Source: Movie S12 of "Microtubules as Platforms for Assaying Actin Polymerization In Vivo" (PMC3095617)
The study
The authors attach actin regulators to a microtubule-binding domain (MBD, from human MAP4), so that the regulator is placed along microtubules, and use live imaging to ask what each regulator does there. The cells are B16-F1 mouse melanoma cells plated on laminin.

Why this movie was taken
It tests a fragment of cortactin, a protein that binds the Arp2/3 complex (an actin filament nucleator). The fragment, residues 1-84, is cortactin's isolated Arp2/3-binding surface. A live cell co-expresses two fusions, shown side by side in greyscale by epifluorescence. Left: EGFP-MBD-Cttn 1-84, the microtubule-targeted fragment. Right: mCherry-p16B (ArpC5B), a subunit that reports where Arp2/3 complex is. Both panels show the same field. There are 29 frames; the printed clock is in seconds and reads 300 in the last frame; no number is legible in the first. Scale bar 10 µm.

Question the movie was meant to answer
Where is the Arp2/3 complex signal relative to the microtubule-targeted cortactin fragment, and does this change over time?

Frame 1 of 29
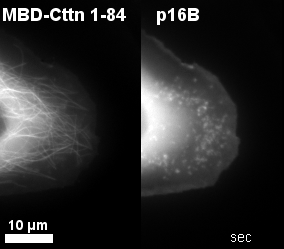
This melanoma cell spreads on laminin by growing branched actin. Arp2/3 complex, when activated by factors such as WAVE at the leading edge, starts new filaments from the sides of old ones and so drives lamellipodium protrusion. Full-length cortactin is a weak activator in vitro and stabilises branches, but that activity needs its F-actin-binding repeats (PMC3762189). A near-identical fragment, residues 1-76, bound Arp2/3 at micromolar affinity but neither bound F-actin nor activated the complex alone (PMC10613254). Tethering this surface to microtubules therefore asks only whether it can capture Arp2/3 in a living cell.

At the start the bait is in place: MBD-Cttn 1-84 decorates a dense microtubule array that fans out from around the nucleus, with several ends only 1–2 µm from the front edge. p16B does not mirror the microtubules. It lies in scattered puncta, a thin rim along parts of the edge, and a diffuse pool, brightest where the cell is thick. No p16B lines match the microtubules, although perinuclear haze could hide weak signal there. The overlap that does show runs the other way: faint fragment spots sit on many p16B puncta away from filaments, so some fragment may join Arp2/3 that is already assembled, unless p16B signal leaks between channels. The puncta are probably vesicles or other sites with branched actin, but their identity is unmarked.

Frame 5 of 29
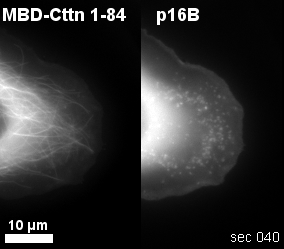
The melanoma cell is protruding, and its Arp2/3 complex still works from the membrane rather than from the microtubules. Over 40 s the broad front advances by roughly 1 µm (about 1.5–2 µm/min), with p16B holding a thin rim along the moving edge. That fits branched actin pushing the membrane, presumably through the cell's own WAVE pathway, so the tethered fragment has not visibly disabled Arp2/3 there.

The microtubules reorganise at the same time: some ends shift or bend, while one prominent end near the front barely advances as the edge moves beyond it. Others drop out of view between 30 and 40 s, when focus softens, so I cannot call that depolymerisation. The fragment stays on these filaments, yet p16B forms no matching lines, even in the thin periphery where haze is low.

The p16B puncta stay in a band behind the edge without lining up along filaments. Most hold their places from one 10 s step to the next, but the pattern is largely replaced over 40 s with no common displacement. That fits patches that assemble and disperse in place better than directed transport of the whole population, though single vesicles could still move and the focus change may contribute.

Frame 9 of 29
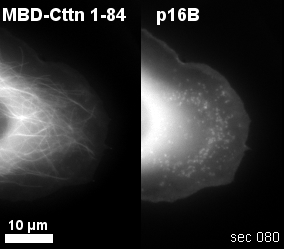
The melanoma cell keeps protruding steadily, and Arp2/3 is still not captured along the microtubules that carry the fragment. The front gains another 1 µm or so in 40 s, and up to about 2 µm at its lower shoulder, so the edge's own actin machinery remains active even though p16B there is only a faint rim. A short spike also emerges from the front and persists as the edge advances, probably a filopodium of bundled actin. A discrete dot of fragment signal marks its tip with no comparable p16B spot, so this is not just diffuse cytoplasm; some fragment seems to collect there without Arp2/3, for a reason the movie does not show. A similar dot sits at the lower corner of the front.

The fragment stays on microtubules that bend and reorganise; one lower filament lengthens by about 1 µm, but p16B draws no line along it. The puncta band follows the edge forward, by about 0.8 µm, while individual puncta show no common shift. New puncta probably form toward the front as older ones disperse. One bright punctum stays in place throughout, so lifetimes differ widely.

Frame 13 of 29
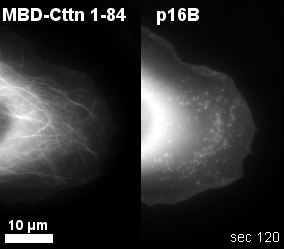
The cell is still advancing at about 2 µm/min at its tip, but its edge is becoming less uniform, and local actin regulation rather than the microtubule array sets where p16B gathers. The membrane just above the short spike moves out past it and swallows part of its base, while the membrane just below lags and leaves a dent; the spike's tip, still marked by its fragment dot, hardly moves outward. On the upper flank p16B thickens from about 100 s into an uneven band while the edge there slows, probably a ruffle where the lamellipodium lifts and folds; the fragment channel brightens slightly there too, so extra thickness may explain part of it.

The microtubules keep bending, and one front end gains roughly 1 µm, still without a continuous p16B line. A short chain of p16B puncta does assemble ahead of the main band and partly overlaps a hooked microtubule end. Contact is possible, but it is discrete, and other peripheral microtubules carry no such row, so chance overlap is as likely as capture. The long-lived punctum still holds its place.

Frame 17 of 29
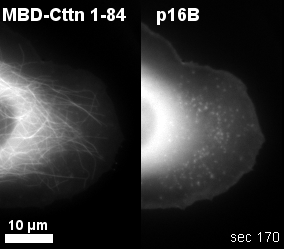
The melanoma cell's microtubules extend further into the advancing front, yet Arp2/3 complex still does not spread onto them. One filament grows toward the tip by about 2 µm over the last 20 s. Another lengthens along the lower front and bends nearly parallel to the edge, perhaps deflected by the actin network there. Both carry MBD-Cttn 1-84 where haze is low, but neither has a p16B line. Focus sharpens between 120 and 140 s, which may exaggerate how many filaments appear new.

The chain of p16B puncta near the hooked end disperses while a fragment-decorated filament still lies there, which favours chance overlap over stable capture. The puncta band also loosens, probably through turnover of actin patches, although the long-lived punctum remains.

This is a strong phase of protrusion: the tip keeps about 2 µm/min, the upper flank resumes as its p16B-rich band resolves into a thin rim, consistent with a transient ruffle, and the lower dent largely fills in. The fragment-dotted spike shortens and drifts toward the lower corner, closing on the second dot there. Lateral drift of actin bundles, and their fusion when they meet, is described in other cells (PMC7296148).

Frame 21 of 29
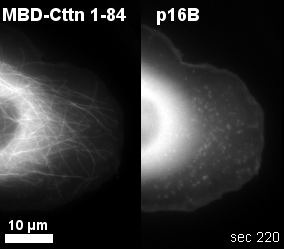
The cell's advance changes shape here: the pointed tip stalls over these 50 s while the edge on either side moves out about 1 µm, leaving a broader, blunter front. The old spike is not absorbed. Its tip dot keeps drifting rearward along the edge and by 200 s lies beside the second dot at the lower corner, where one short projection remains. The two actin bundles have probably come together as the advancing membrane changed their angle. Branched actin is probably still assembling along the flanks, since p16B keeps its thin rim, and it thickens beside the upper notch, perhaps in a small ruffle.

Microtubules keep growing into the stalled tip. Several ends gain roughly 2 µm and now lie within 1–2 µm of the membrane, carrying MBD-Cttn 1-84 into thin cytoplasm where recruitment should be easy to see, yet no p16B lines appear.

p16B puncta instead spread forward and cluster near the lower front, mostly beyond the curved microtubule there. Many have a faint matching fragment spot even away from filaments. Arp2/3 patches therefore seem to form or relocate independently of the microtubules, and some fragment may join them there.

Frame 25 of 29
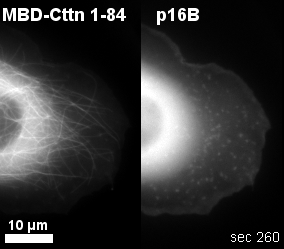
The cell resumes advancing at its tip, where a small point grows out by about 1.3 µm, so the stall there was a pause. The lower flank, behind the corner, also moves out by about 1 µm and up to 2 µm in places, whereas the upper flank gains only about 0.3–0.7 µm and the lower face of the front stalls and becomes slightly concave. p16B there is briefly thicker around 230 s, then returns to a thin rim, probably a small ruffle. The dotted projection at the lower corner goes on sliding rearward along the edge, by about 2 µm, consistent with a filopodium carried sideways.

Microtubules near the front now bend along the edge; one runs close behind the membrane below the new point and another hooks downward in the lower front. This would fit filaments meeting resistance from the actin network or its rearward flow, though flow is not visible here. Both carry MBD-Cttn 1-84, yet neither gains a p16B line.

The curved lower microtubule keeps its place while the puncta cluster ahead of it disperses. That again favours Arp2/3 assemblies that form and turn over independently of the microtubules, even though faint fragment signal accompanies many of the puncta.

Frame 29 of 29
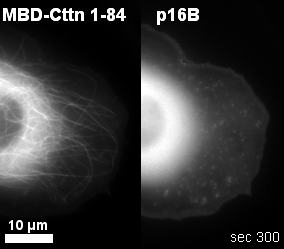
The cell is still protruding, but more slowly: it gains only about two-thirds as much area as in the previous 40 s. The edge moves out by up to 1.3 µm along parts of the lower flank and by about 0.5 µm on the upper flank, and the corner projection reaches about 2 µm further rearward. The face of the front barely advances, and its point retracts and smooths out after 270 s. A thin p16B rim persists. At the upper notch, p16B-lined membrane closes by 270 s around a dark spot that previously lay just outside the edge. The cell may be wrapping a fixed object or fold.

One lower microtubule now reaches 3–4 µm further forward, probably by growth. It carries MBD-Cttn 1-84 without a p16B line.

Some p16B puncta become larger and more clustered near the lower edge from 280 s. One cluster lies close to a microtubule end, but others do not track filaments. As before, faint fragment spots off the microtubules match many p16B puncta, so some fragment may join existing Arp2/3 sites, unless signal leaks between channels.

Over 300 s, then, I see no detectable Arp2/3 recruitment along microtubules in thin cytoplasm; weak or brief binding, or perinuclear recruitment, is not excluded.

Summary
This melanoma cell moves by assembling branched actin at its membrane, while microtubules carrying MBD-Cttn 1-84 extend and bend behind the front. The tip advances about 5 µm by 170 s, close to 2 µm/min. It pauses until about 220 s, so the front broadens, then gains only another 1 µm or so by 300 s as protrusion slows. p16B keeps a thin rim along much of the edge, consistent with endogenous regulators such as WAVE activating Arp2/3 there, although no activator or F-actin is labelled. The nucleus also moves forward, so the cell body follows the front.

p16B puncta start as a dense band behind the edge and spread forward as the lamella grows. Most of the pattern is replaced within tens of seconds without a common displacement, so the puncta probably assemble and disperse in place. A short spike, with a dot of fragment but no clear p16B at its tip, drifts rearward along the edge and joins a projection at the lower corner.

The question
Arp2/3 complex does not follow the fragment onto microtubules, and this does not change over 300 s. On filaments in the readable lamella, away from puncta, p16B is raised by only about 1% of the fragment's own contrast, which is within scatter. In the paper's MBD-VVCA movie the same measure gives about 50%, so lines of that strength would have been seen.

The two signals do overlap elsewhere. About 83% of p16B puncta in the readable lamella have raised fragment signal, including puncta off the filaments, and this holds from the first frame to the last. The share is 53% for MBD alone, near chance, and 87% for MBD-cortactin. So the fragment may join existing Arp2/3 sites instead of drawing Arp2/3 to microtubules. This fits in vitro work: cortactin favours branch junctions over filament sides (PMC3762189), and residues 1-76 bind free complex only at micromolar affinity (PMC10613254). Channel leakage is not excluded, since exposures differ between movies. The answer remains partial: perinuclear haze could hide recruitment and brief binding could escape detection.

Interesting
1. Microtubule ends lie about 3 µm or more behind the pointed tip at 120–170 s, then come within 1–2 µm during the pause (220 s). Actin flow may hold them back, or growth may simply catch up. The link to speed is weak, because at 0 s ends were also within 1–2 µm of a moving edge. Imaging EB3 with labelled actin, then inhibiting Arp2/3, would test it.

2. Fragment spots coincide with p16B puncta. The fragment may bind Arp2/3 at branches, or signal may leak. I am sure of the overlap, not its cause. Single-label cells for leakage, and a fragment mutated in its Arp2/3-binding motif, would decide it.

3. The upper notch stays almost fixed while edges beside it advance. A dark spot just outside it holds its place from the first frame and is enclosed by p16B-lined membrane by 270 s. The cell may be catching on and wrapping an object, or an adhesion may anchor the notch. The position is clear, the anchor is a guess. A membrane marker with labelled paxillin and interference reflection imaging would test it.

